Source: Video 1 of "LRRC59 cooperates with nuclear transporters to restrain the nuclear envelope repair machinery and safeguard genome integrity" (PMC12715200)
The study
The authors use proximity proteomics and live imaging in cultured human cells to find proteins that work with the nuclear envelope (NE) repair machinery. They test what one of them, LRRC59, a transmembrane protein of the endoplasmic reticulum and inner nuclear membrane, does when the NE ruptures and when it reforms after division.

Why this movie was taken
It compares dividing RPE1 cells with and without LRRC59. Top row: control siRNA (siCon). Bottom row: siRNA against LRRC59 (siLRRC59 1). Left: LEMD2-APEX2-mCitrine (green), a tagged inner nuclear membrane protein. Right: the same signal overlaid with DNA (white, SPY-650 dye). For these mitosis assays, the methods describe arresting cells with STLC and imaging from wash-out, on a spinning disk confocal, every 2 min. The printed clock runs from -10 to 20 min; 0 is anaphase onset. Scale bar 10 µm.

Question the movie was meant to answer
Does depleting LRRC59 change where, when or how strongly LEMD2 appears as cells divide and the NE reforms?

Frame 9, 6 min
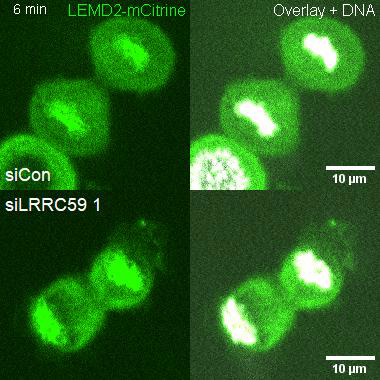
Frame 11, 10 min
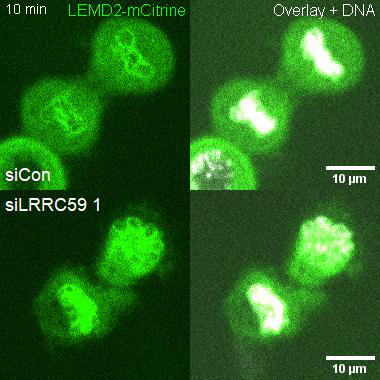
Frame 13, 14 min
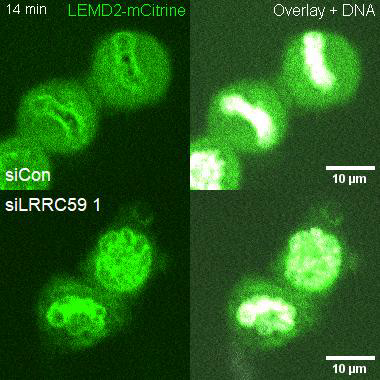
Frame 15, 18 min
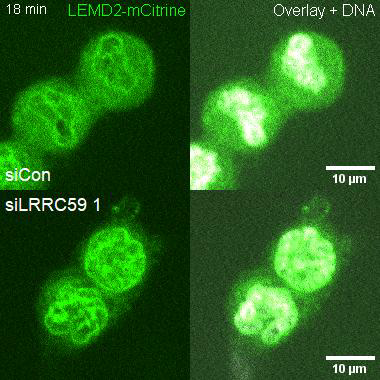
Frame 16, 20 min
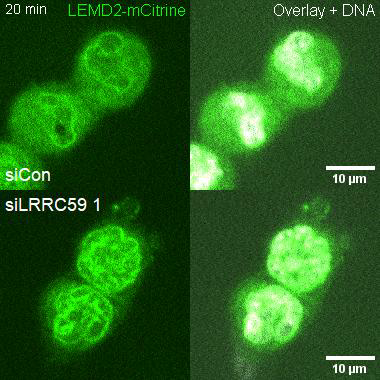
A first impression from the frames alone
The ER pool of LEMD2 appears to drain after depletion, while the control stops recruiting with a full reservoir. Frames: the depleted cytoplasm starts bright in metaphase and becomes dim around the chromatin by about 10 min as chromatin LEMD2 rises; the control cytoplasm remains clearly filled to 20 min although its chromatin signal has stopped rising. Inference: control recruitment is not limited by supply, so something holds LEMD2 in the ER or caps its chromatin sites. LRRC59 could act in the ER as a retention partner or in the inner membrane as a competitor. This is a different idea from failed CHMP7-dependent clearing, which need not empty the ER.

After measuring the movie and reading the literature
Cytoplasmic LEMD2 dims more after LRRC59 loss
In two filmed divisions lacking LRRC59, the cytoplasmic signal of the membrane protein LEMD2 fell somewhat more than in two control divisions as nuclei reformed, but control cells lost some too, only two of four depleted daughters stood clearly apart at early times by the stricter measure, and the cause was not tested.

What would decide this is missing: no ER marker, no z-stack, and in-plane LEMD2 does not balance. So the mechanism is untested.

LEMD2 lies in the ER in mitosis and gathers on chromosomes as the nuclear envelope reforms. The reader saw the ER pool drain after LRRC59 depletion while control kept a full reservoir.

Seen: in the main movie, depleted cytoplasm falls from about 141 to 99 and 67 in the two daughters at 10 min, control from about 118 to 91 in both (pooled values hold at three thresholds). So control is not full, and the depleted pool is not empty. Measured from metaphase, 2 of 4 depleted daughters across the main movie and Video 2 lie clearly beyond all four controls early on; two sit at the control edge. Measured from each daughter's own frame before recruitment, 4 of 4 lose more, but I chose that baseline afterwards, and at 6 min in the main movie only 1 of 2 does.

Several results count against a simple drain. Video 2 control cytoplasm later falls about 70%, deeper than the depleted cell's 43%, as cells flatten. The main depleted cell gains 30% in-plane signal, so membrane moves through the section; its daughters turn and nuclear pixels clip. Control nuclear LEMD2 stops rising in density, not in share. The paired cells also began unequal.

Likely cause, by inference: LEMD2 is over-recruited and poorly released, and the ER loses what the envelope keeps. Main-movie chromatin density is alike at 4 min and then diverges, which fits failed release; Video 2 depleted chromatin keeps rising after control peaks, so extra recruitment contributes. The paper reports unchanged LEMD2 level and similar curves after CHMP7 or CHMP2A loss. The nearest other paper opened, PMC8324300, shows LEM2 persisting after CHMP7 loss. ER retention, site competition and failed disassembly would all lower the ER pool, so dimming cannot choose among them. LRRC59ΔNLS rescues interphase ruptures, which leaves an ER role open, but it may still diffuse to the inner membrane.

Fig. 4e contains these frames without comment on cytoplasm. The nuclear signal is regularised by a perinuclear band; whether dimming feeds the fold change should be checked on raw data. What remains new is a reciprocal dimming in two divisions: modest, partly repeated, unexplained by this movie.

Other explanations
1. LRRC59 retains LEMD2 in the ER (about 12%). Needs: binding in mitosis, ER-confined rescue in mitosis; neither exists in what I read. For: luminal binding, ER-like proximity foci, ΔLUM fails to rescue; LRRC59ΔNLS rescues interphase ruptures, so importin-driven entry is not needed there, though ΔNLS may still diffuse inward. Against: ER LEMD2 is visible in depleted interphase cells; early main-movie chromatin density is not higher.
2. LRRC59 competes with or caps LEMD2 at inner-membrane sites (about 13%). Overlaps the authors' inner-membrane disassembly model (Supp. Fig. 9 legend). It predicts the same drain. Needs site-occupancy measurements; none.
3. Mainly ER leaving the section or changing shape (about 15% as sole cause; likely contributor). For: totals not conserved, turning, small late ROI, control in Video 2 also falls about 70% as cells flatten. Against: the drop starts at recruitment, before most of the turning, in both movies.
4. Bleaching: rejected for the main depleted cell.

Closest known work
Nearest opened: PMC12715200 (source): same cells, LEMD2 hyper-recruitment and persistence. PMC8324300 (opened): CHMP7 depletion leaves LEM2 on the reforming envelope (25 control, 18 and 14 depleted cells). Same: LEM2 persisting at mitotic exit. Differs: CHMP7 rather than LRRC59; no ER-pool measurement in the passages read. Left as new: only the reciprocal cytoplasmic dimming, in 2 divisions. Abstracts only, not opened: PMC6359192 (LRRC59 targeting to ER and inner membrane), PMC5587084 (inner-membrane proteins arrive by diffusion and are held by nuclear partners).

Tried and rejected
First segmentation counted large depleted nuclei as cytoplasm, giving about 100 at 20 min; replaced. In-plane mass balance tried in both movies and not closed. Bleaching rejected. First Video 2 run truncated, redone, then repeated with three ring distances. Interphase movies looked at, not quantified: expression varies too much between cells.

